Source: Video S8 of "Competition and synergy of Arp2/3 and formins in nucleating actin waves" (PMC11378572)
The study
The authors use rat basophilic leukemia (RBL-2H3) mast cells, whose cortex shows recurrent waves of actin assembly and disassembly. They image two classes of actin nucleator, formins (such as FMNL1) and the Arp2/3 complex, by TIRF microscopy, which shows the membrane facing the coverslip, and test how they relate using mutants and inhibitors.

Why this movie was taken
It is an acute inhibitor experiment. One cell co-expresses FMNL1-GFP (left panel) and mCherry-Arp3, marking the Arp2/3 complex (right panel). The Arp2/3 inhibitor CK-666 is added during imaging, first 50 µM, then 150 µM (from the bars, roughly 5 and 12 min). Images are in inverted greyscale, so darker means more signal. Below each panel is a kymograph, apparently taken along the dashed line; blue arrowheads mark the current time. The clock runs from 00:00 to 20:00 (min:s); 3 s per acquired frame, played at 60× real time. Scale bar 10 µm.

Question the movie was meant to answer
What happens to FMNL1 and Arp3 signals and their waves at the cell cortex when Arp2/3 is inhibited at increasing doses?

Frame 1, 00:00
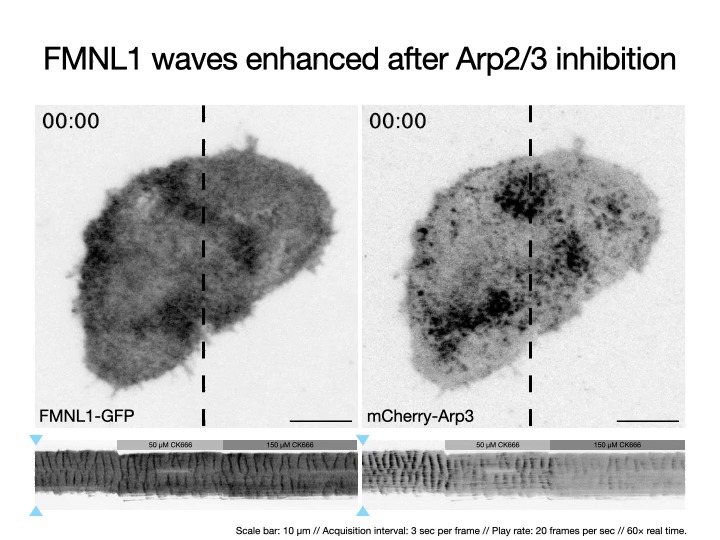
The ventral cortex of this mast cell is an excitable actin layer, and this frame catches it mid-wave, before any drug. Two kinds of nucleator build its filaments. Arp2/3, once activated by nucleation-promoting factors, grows branches off existing filaments. FMNL1, a formin usually recruited and released from autoinhibition by Rho-family GTPases such as Cdc42, promotes unbranched filaments. In cortical waves generally, self-amplifying activation followed by delayed inhibition makes assembly travel and recur.

Both nucleators are unevenly recruited here. Arp3 gathers as dense puncta, probably small foci of branched actin, clustered into several patches with sparsely occupied cortex between them. FMNL1 forms smoother, broader bands over a substantial membrane-wide background. The two coincide only partly: they share a patch near the cell centre, but FMNL1 is also strong along one margin where Arp3 shows just scattered puncta. That mismatch could mean they peak at different phases of the same wave, though one frame cannot give the order. The pre-drug kymographs show regular stripes in both channels, so the patches belong to recurrent waves, returning every few tens of seconds.

CK-666 holds Arp2/3 in its inactive conformation. Adding it asks whether FMNL1 waves need branched actin, run independently of it, or are restrained by it, perhaps through competition for actin monomers or shared upstream activators.

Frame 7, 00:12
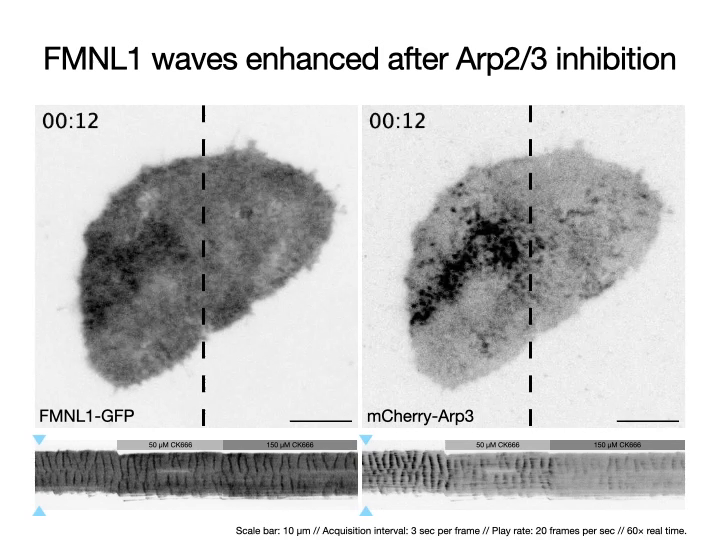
Branched-actin nucleation is sweeping into cortex that was quiet seconds ago, so the excitable cycle is running normally before any drug. At 6 s, Arp3 puncta surround a sparsely occupied region in one half of the cell. By 12 s that region is crossed by a dense Arp3 band from the cell margin to the centre, while the earlier patches on either side of it have thinned or vanished. Whole patches turn over within about ten seconds, so the wave probably travels by new puncta assembling ahead and old ones disassembling behind, rather than by puncta sliding along the membrane. Cortex just vacated is probably refractory.

FMNL1 now occupies much the same region, as a broader, fainter zone. It was already strong along the nearby margin at the start, when Arp3 there was scattered, which hints that FMNL1 may rise before Arp3; a single passage cannot settle this. The cell outline barely changes, so this is assembly within the adherent cortex, not edge advance.

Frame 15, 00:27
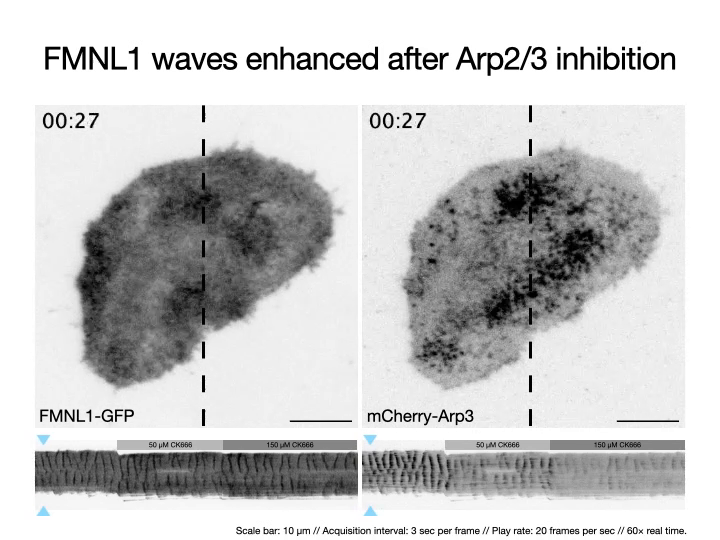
Within 15 s the Arp3 wave hands its activity on to neighbouring cortex. The dense band holds and shifts slightly until about 18 s, then breaks up by 24 s. Part of the front has moved toward the opposite margin at very roughly half a micrometre per second, while new patches rise in the other half of the cell and near the far edge, where Arp3 was sparse. By 27 s the first zone has only scattered puncta, as expected if delayed inhibition or depletion shuts Arp2/3 activation down behind the front while rested cortex fires.

FMNL1 accompanies the new Arp3 patches as broader zones. It had faded from the first zone by 18 s while Arp3 was still dense there, and by 27 s it is strong again along that margin, with Arp3 low. This recalls the pattern at time zero, suggesting a cycle of roughly half a minute and strengthening the hint that FMNL1 leads Arp3. If so, FMNL1 recruitment probably does not need local Arp2/3 assembly first.

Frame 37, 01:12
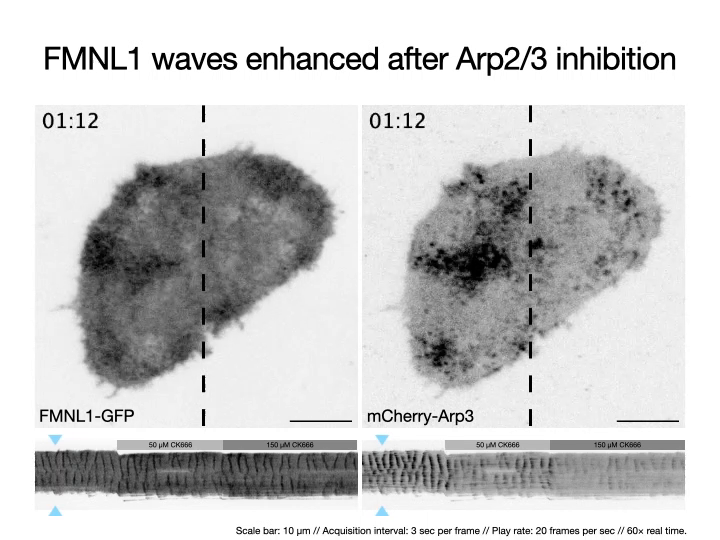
Before any drug, the cortex is cycling as a self-sustained oscillator. Arp3 at 54 s almost repeats its 27 s layout, with a patch near one margin and a diagonal band across the cell, and 63 s likewise resembles 36 s. This supports the cycle of roughly half a minute. Successive waves also reuse similar routes, activity passing from that margin through the interior into the neighbouring half at very roughly half a micrometre per second. Each wave's refractory trail probably steers the next, though a fixed feature of the cortex could do so too.

FMNL1 strengthens along two margins by 39 s while Arp3 there is sparse, and dense Arp3 appears just inside them by 48 s. This fits FMNL1 leading, but it could also be a remnant of the previous wave. At 72 s both nucleators share a band reaching the margin, with FMNL1 weighted toward the edge and Arp3 further inside, so their phases overlap but differ. This rhythm is the baseline for CK-666.

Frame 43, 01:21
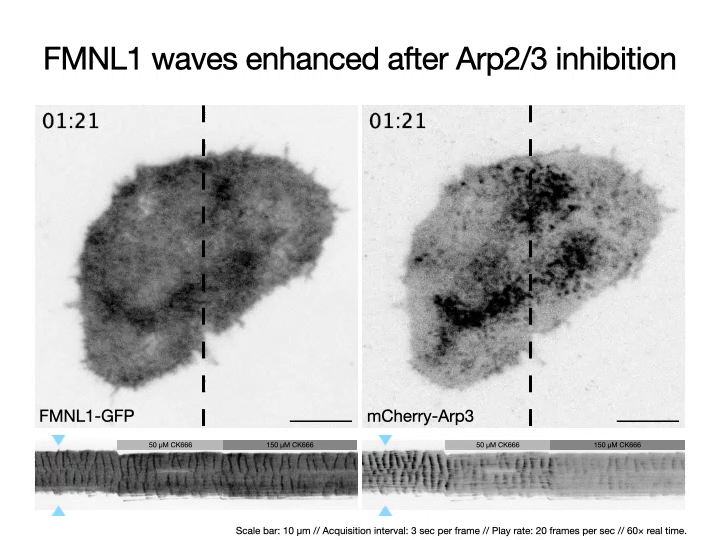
Separate waves of branched-actin assembly are meeting and merging, as expected in an excitable cortex where spent zones leave only some routes open. At 72 s, the Arp3 band reaching in from one margin and a patch in the nearby lobe are separated by sparse cortex. Arp3 fills that gap by 78 s, and by 81 s a single curved front runs toward the cell centre, with the former band thinning behind it. Another patch travels through the upper interior at roughly half a micrometre per second, matching earlier waves, while Arp3 condenses in the opposite half, where it was sparse.

FMNL1 fades from the margins and by 81 s follows the same curved front, more faintly. In the opposite interior it rises together with Arp3 around 78 s, with no clear lead at 3 s sampling. That is no evidence against a lead: averaged over all the wave passages so far, FMNL1 peaks about 2 s before Arp3, inside the cell as well as at margins, which is less than one frame and so invisible in a single passage. The lead looks longer at margins probably because waves enter there while Arp3 is still weak. Shared upstream activation could recruit both nucleators, FMNL1 slightly sooner.

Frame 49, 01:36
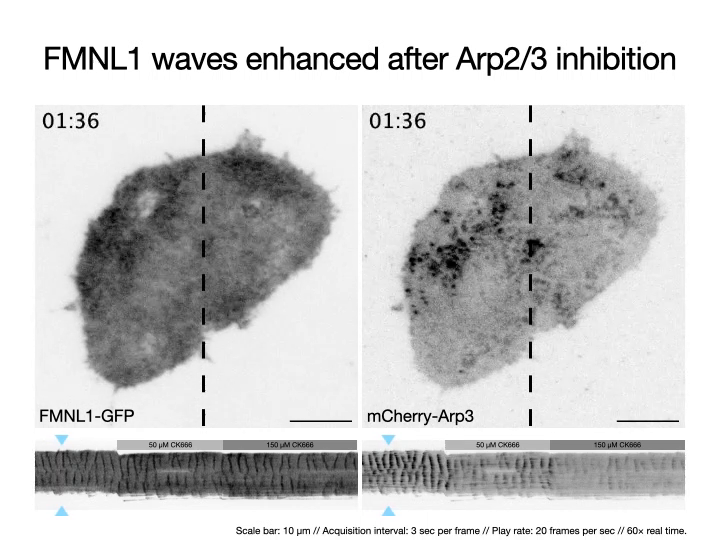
The cortex finishes one round of branched-actin assembly and starts the next from its edges. The merged Arp3 front and the two interior patches thin together from 81 to 90 s, leaving dispersed puncta. This fits delayed inhibition ending assembly almost synchronously across the ventral cortex. Arp3 then reassembles at the rested margin: scattered puncta at 87 s, a compact cluster at 90 s, and by 96 s a broken arc reaching into the upper interior.

FMNL1 is already strong along that margin at 87 s, while Arp3 there is sparse. It also concentrates at two small foci on other margins by 90 s, where Arp3 is weak. By 96 s the edge bulges slightly at both sites, and Arp3 puncta have appeared just inside the upper one. Waves therefore seem to enter from margins with FMNL1 first and Arp3 filling in further inside, perhaps because upstream GTPases are activated there first. Formin-built filaments may help push these protrusions or prime Arp2/3 branching, but the sequence alone cannot show cause.

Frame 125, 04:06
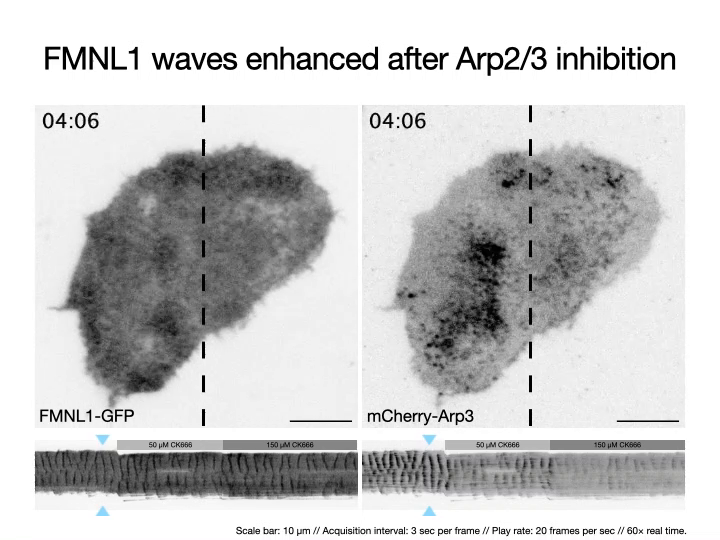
The cortex is still cycling without drug, and its branched-actin waves stay strong but do not keep one fixed layout. Arp3 forms a diagonal band at 2:24, four compact patches at 2:51, then bands through the interior from 3:18, with the densest zone shifting toward the lower lobe by 4:06. The kymograph stripes continue throughout, so the similar bands are probably successive waves rather than one lasting structure. This weakens the earlier idea that fixed cortical features set the routes; shifting refractory trails fit better.

FMNL1 and Arp3 coincide in interior patches at 2:51 and, more faintly, at 4:06, supporting shared upstream activation there. At margins FMNL1 stays the broader signal: by 4:06 it is strong along the upper edge and lower tip, where Arp3 is patchy or sparse. Snapshots about one cycle apart cannot show which leads. Both nucleators therefore enter CK-666 treatment with robust, partly overlapping rhythms.

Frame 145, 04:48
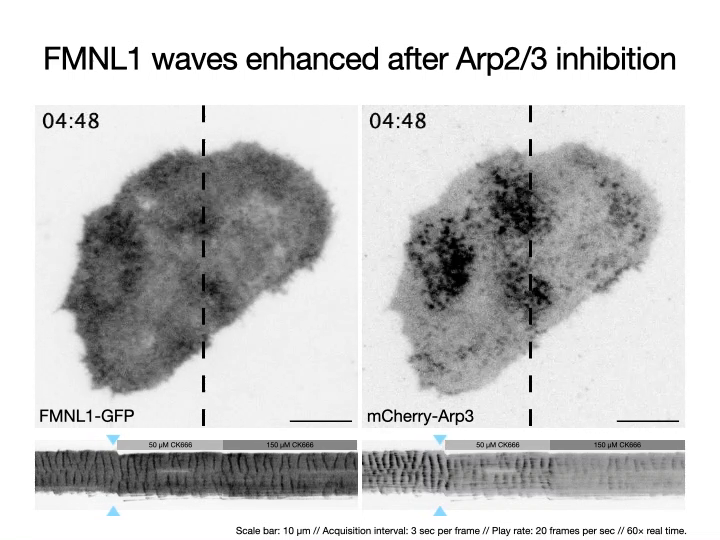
The cortex is still cycling at full strength just before CK-666, with the left margin acting as a recurrent starting site for branched-actin waves. Arp3 is only scattered there at 4:15, but by 4:24 it forms a dense band just inside. That band travels inward to near the midline by 4:39, about half a micrometre per second, matching earlier waves. By then a compact Arp3 cluster has appeared at the vacated margin, and it expands into a large interior patch by 4:48. This start-to-start interval of roughly 25 s suggests the refractory zone recovers while the previous wave is still running.

FMNL1 is strong along this margin at 4:15, before the Arp3 band. At 4:39 it is again broad there when Arp3 is only a small cluster. Two successive rounds support FMNL1 leading at margins, probably through earlier GTPase activation, though correlation cannot show that it triggers Arp2/3. In the interior, both nucleators share the midline patches, with FMNL1 fainter.

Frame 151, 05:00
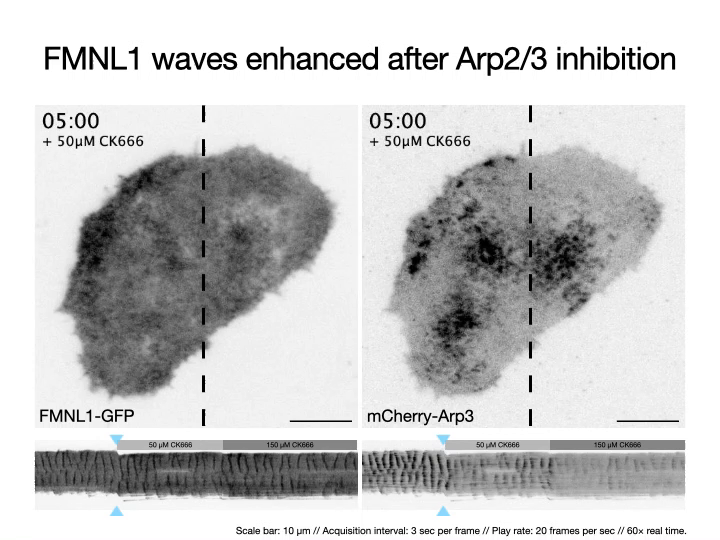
The branched-actin cycle carries straight into the first seconds of CK-666, with no inhibition visible yet. The large Arp3 patch inside the left margin moves inward and toward the lower lobe, then separates by 5:00 into two weaker patches. The midline patches pass together into the right half, leaving the upper cortex sparse. A compact Arp3 cluster is back at the left margin, about 20 s after the one at 4:39, so the pre-drug rhythm still holds as 50 µM CK-666 goes on. A delay is expected: the drug must enter the cell, and it mainly blocks new activation, so branches already made must turn over first.

FMNL1 is now strong in a continuous rim along the upper-left margin, where Arp3 has only small clusters, while sharing the right interior patch more faintly. That repeats the FMNL1-leading margin phase seen in earlier rounds, so this rim cannot yet be credited to the drug. The next few cycles are the real test.

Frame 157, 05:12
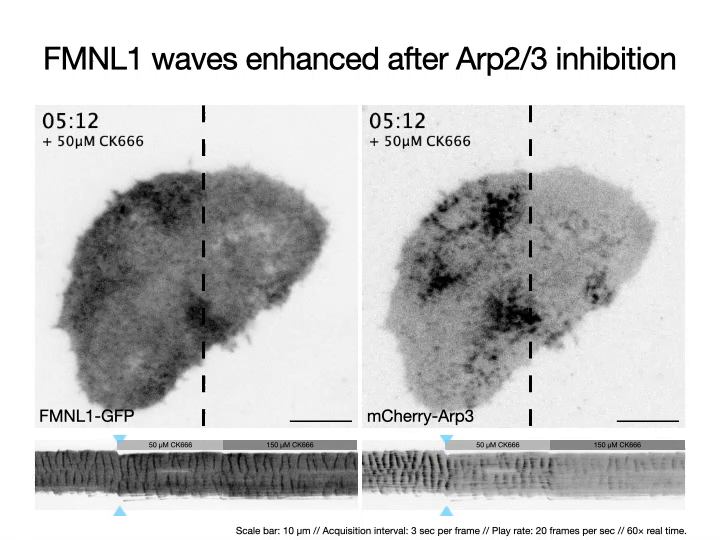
Branched-actin waves complete another handover about 12 s into 50 µM CK-666, so most of the Arp2/3 pool can evidently still be activated. The left-margin Arp3 cluster spreads into a broad arc by 5:03, moves inward, and by 5:12 has resolved into two dense patches. The midline and lower-lobe patches meanwhile join into one curved front, which condenses and travels toward the lower-right margin. The right interior patch disperses without replacement. That could be ordinary refractoriness or early drug action, and only later cycles can separate them. The whole outline shifts together, probably stage movement on drug addition rather than retraction.

The FMNL1 rim seen at 5:00 preceded this Arp3 arc, again supporting an FMNL1 lead at margins, and it too was probably a normal wave phase. FMNL1 then follows both the upper patch and the lower front. Its strong overlap with Arp3 in the latter suggests shared upstream activation still drives both nucleators.

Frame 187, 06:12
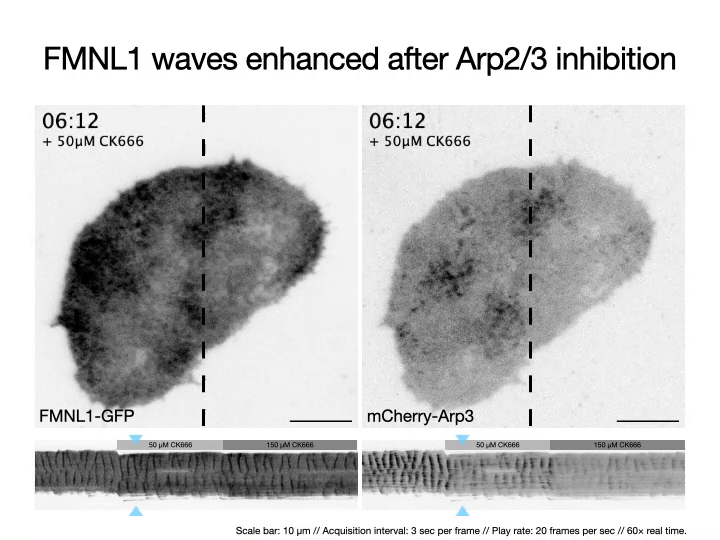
CK-666 now appears to take hold: branched-actin assembly weakens while FMNL1 waves strengthen, so the two nucleators uncouple in amplitude but keep cycling. Arp3 still forms dense patches at 5:18, then spreads thin by 5:30 and is mostly scattered puncta by 5:42. Later waves assemble only paler patches, as expected if 50 µM leaves part of the Arp2/3 pool activatable.

FMNL1 forms a strong left rim at 5:30, spreads inward by 5:42, and is back as a rim at 6:00, broadening again by 6:12. The roughly 30 s rhythm therefore survives. Arp3 patches sit toward the inner side of these zones, supporting the FMNL1 lead at margins. FMNL1 also fills the lower lobe's inner margin at 5:42, where Arp3 is sparse.

A closer membrane in TIRF should raise both signals, so their divergence suggests real redistribution. FMNL1 recruitment evidently tolerates much-reduced Arp2/3 activity; probably branched actin normally restrains it, through negative feedback on upstream GTPases or competition for monomers.

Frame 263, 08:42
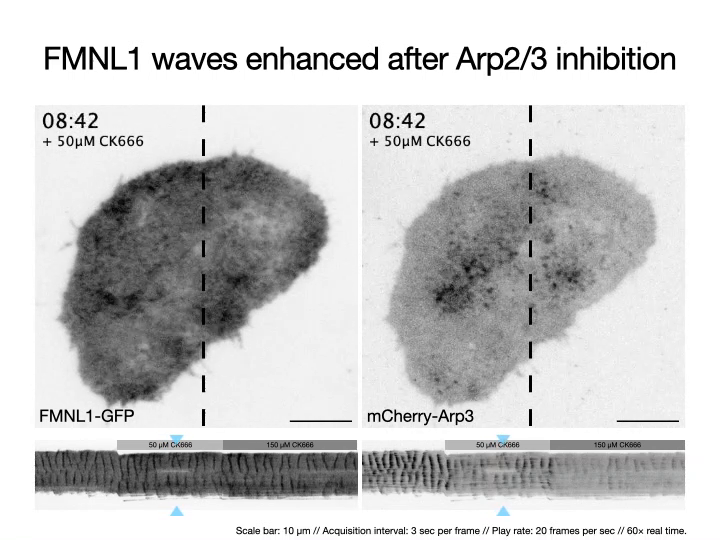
The cortex stays partly inhibited under 50 µM CK-666, but the initial boost to FMNL1 is already fading. FMNL1 waves swing about a quarter more widely than before the drug early in this stretch and only about a tenth more by its end, with scatter between waves: strong left rims at 7:03 and 7:27, weaker zones at 7:51 and 8:42. Arp2/3 still cycles at about half its former puncta amplitude. It gathers in lower-lobe and right-interior patches at 7:03, the upper interior at 7:27, a diagonal band at 8:15 and two interior patches at 8:42. The upstream rhythm therefore persists, at roughly 30 s, probably activating the Arp2/3 still free of drug.

FMNL1 waves are about as strong at margins as inside, whereas Arp3 is much weaker at margins. Yet in both places Arp3 follows FMNL1 by about 2–3 s, so margins differ in how much Arp3 assembles rather than in whether the two are coupled. The fading boost suggests that the cortex adapts to less branched actin, although part of the initial rise could come from the drug addition itself, as there is no vehicle control here.

The lower-right margin bulges with strong FMNL1 at 6:39 and 7:27, flattens by 7:51, and bulges again at 8:42, with Arp3 mainly further inside. Formin-built filaments may be driving these brief protrusions.

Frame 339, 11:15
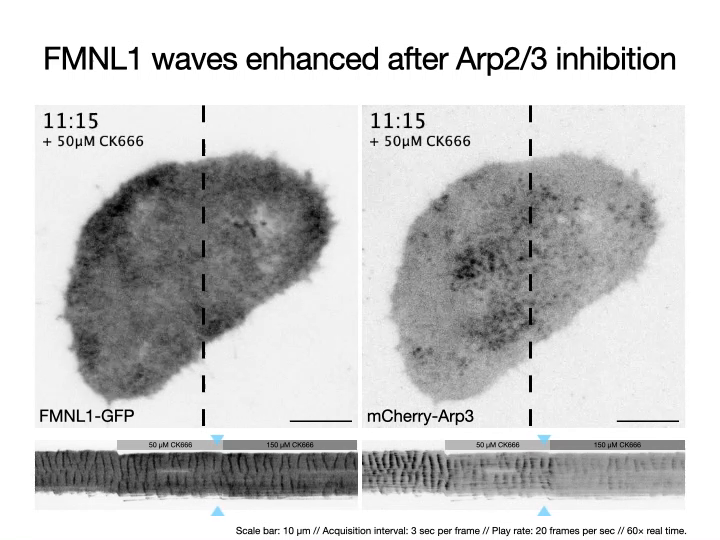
Under 50 µM CK-666 the cortex drifts back toward its drug-free balance: Arp2/3 assembly partly recovers while FMNL1 waves lose their early enhancement. Arp3 gathers in an upper-left patch at 9:06, a diagonal band at 9:36, a curved midline band at 10:00 and a compact patch at 10:48. The swings in its puncta grow by roughly a third from their low point after drug addition, to about two-thirds of the pre-drug size. FMNL1 waves meanwhile return to about pre-drug amplitude by 10:00. The two changes mirror the initial response in reverse, supporting restraint of FMNL1 by branched actin, though bleaching or adaptation upstream could contribute to the FMNL1 decline.

FMNL1 matches the 9:36 band and the 10:48 patch, supporting shared activation inside. It is weak in the 10:00 band, however, and at 10:24 and 11:15 forms rims where Arp3 is sparse, which fits Arp3 trailing FMNL1 by about 2 s throughout this stretch.

The lower-right bulge peaks near 9:18, then withdraws by 9:36, leaving thin processes, probably retraction fibres. FMNL1 stays concentrated at its base as it flattens, so FMNL1 recruitment alone does not suffice for protrusion, weakening the earlier suggestion.

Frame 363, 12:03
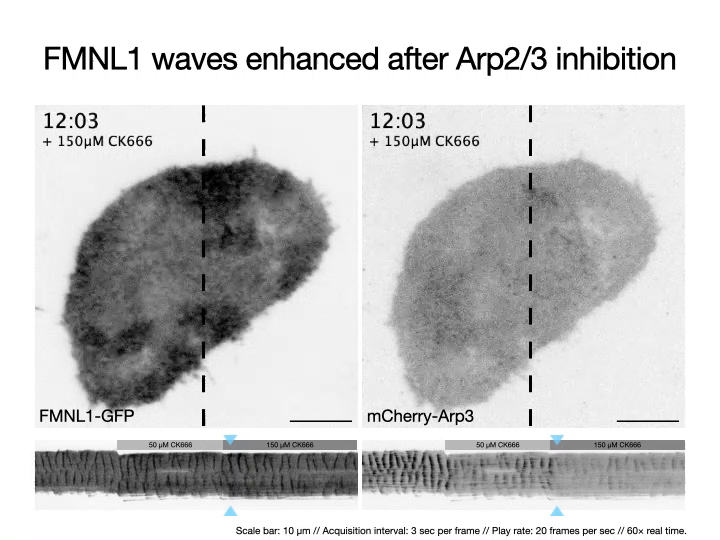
Branched-actin assembly collapses within about 25 s of the step to 150 µM CK-666, while FMNL1 waves keep forming and travelling. Arp3 still gathers in dense patches at 11:24 and 11:30, and in two midline patches at 11:39, just after the label changes. These thin by 11:48, and by 12:03 the Arp3 puncta are almost gone. Existing foci probably turn over normally, while most Arp2/3 is now blocked from building replacements.

FMNL1 instead forms a strong left patch at 11:48 that moves into the lower lobe by 12:03, at about 0.7 µm per second, at least as fast as earlier waves. It is also strong at the upper midline, where Arp3 leaves only a faint, smooth haze, possibly complexes recruited by upstream activators but not built into branches. Membrane lift-off should dim both signals, so this selective loss suggests that FMNL1 wave propagation needs little, if any, dense branched-actin assembly. FMNL1 also brightens across the cell after the step, as it did after the first dose; whether this outlasts the addition needs more cycles.

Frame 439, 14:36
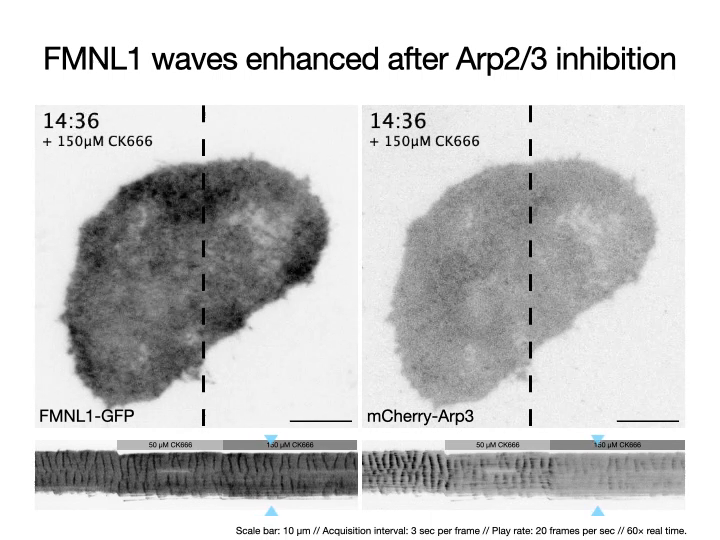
The cortex keeps launching FMNL1 waves under 150 µM CK-666 with almost no dense branched-actin assembly, so formin recruitment must draw on an excitable signal that needs little Arp2/3 activity. The extra dose boosts FMNL1 a second time, but briefly. Having sunk to pre-drug amplitude late in the 50 µM period, FMNL1 waves swing about 30% more widely around 12–13 min, then fall back close to pre-drug strength by 14:36. Arp3 shows only faint patches beneath FMNL1 zones in the upper-left interior at 12:30 and the lower interior at 12:54, then becomes nearly uniform by 14:36. FMNL1 therefore fades again without visible Arp3 recovery, so returning branched actin cannot be the only reason. Adaptation of upstream signalling, bleaching or a passing effect of the addition are alternatives.

FMNL1 changes place from wave to wave: a left rim and lower-midline patch at 12:54, a broad upper zone at 13:42, then upper-midline and right-margin zones at 14:36. Waves now return about every 33 s, against 28 s before the drug, perhaps because branched actin normally helps reset the cortex. Residual Arp3 follows FMNL1 by about 3 s, slightly later than the 2 s before drug, as expected if the remaining complexes respond more slowly. Pale interior spots lack both markers, probably where the membrane sits further from the coverslip.

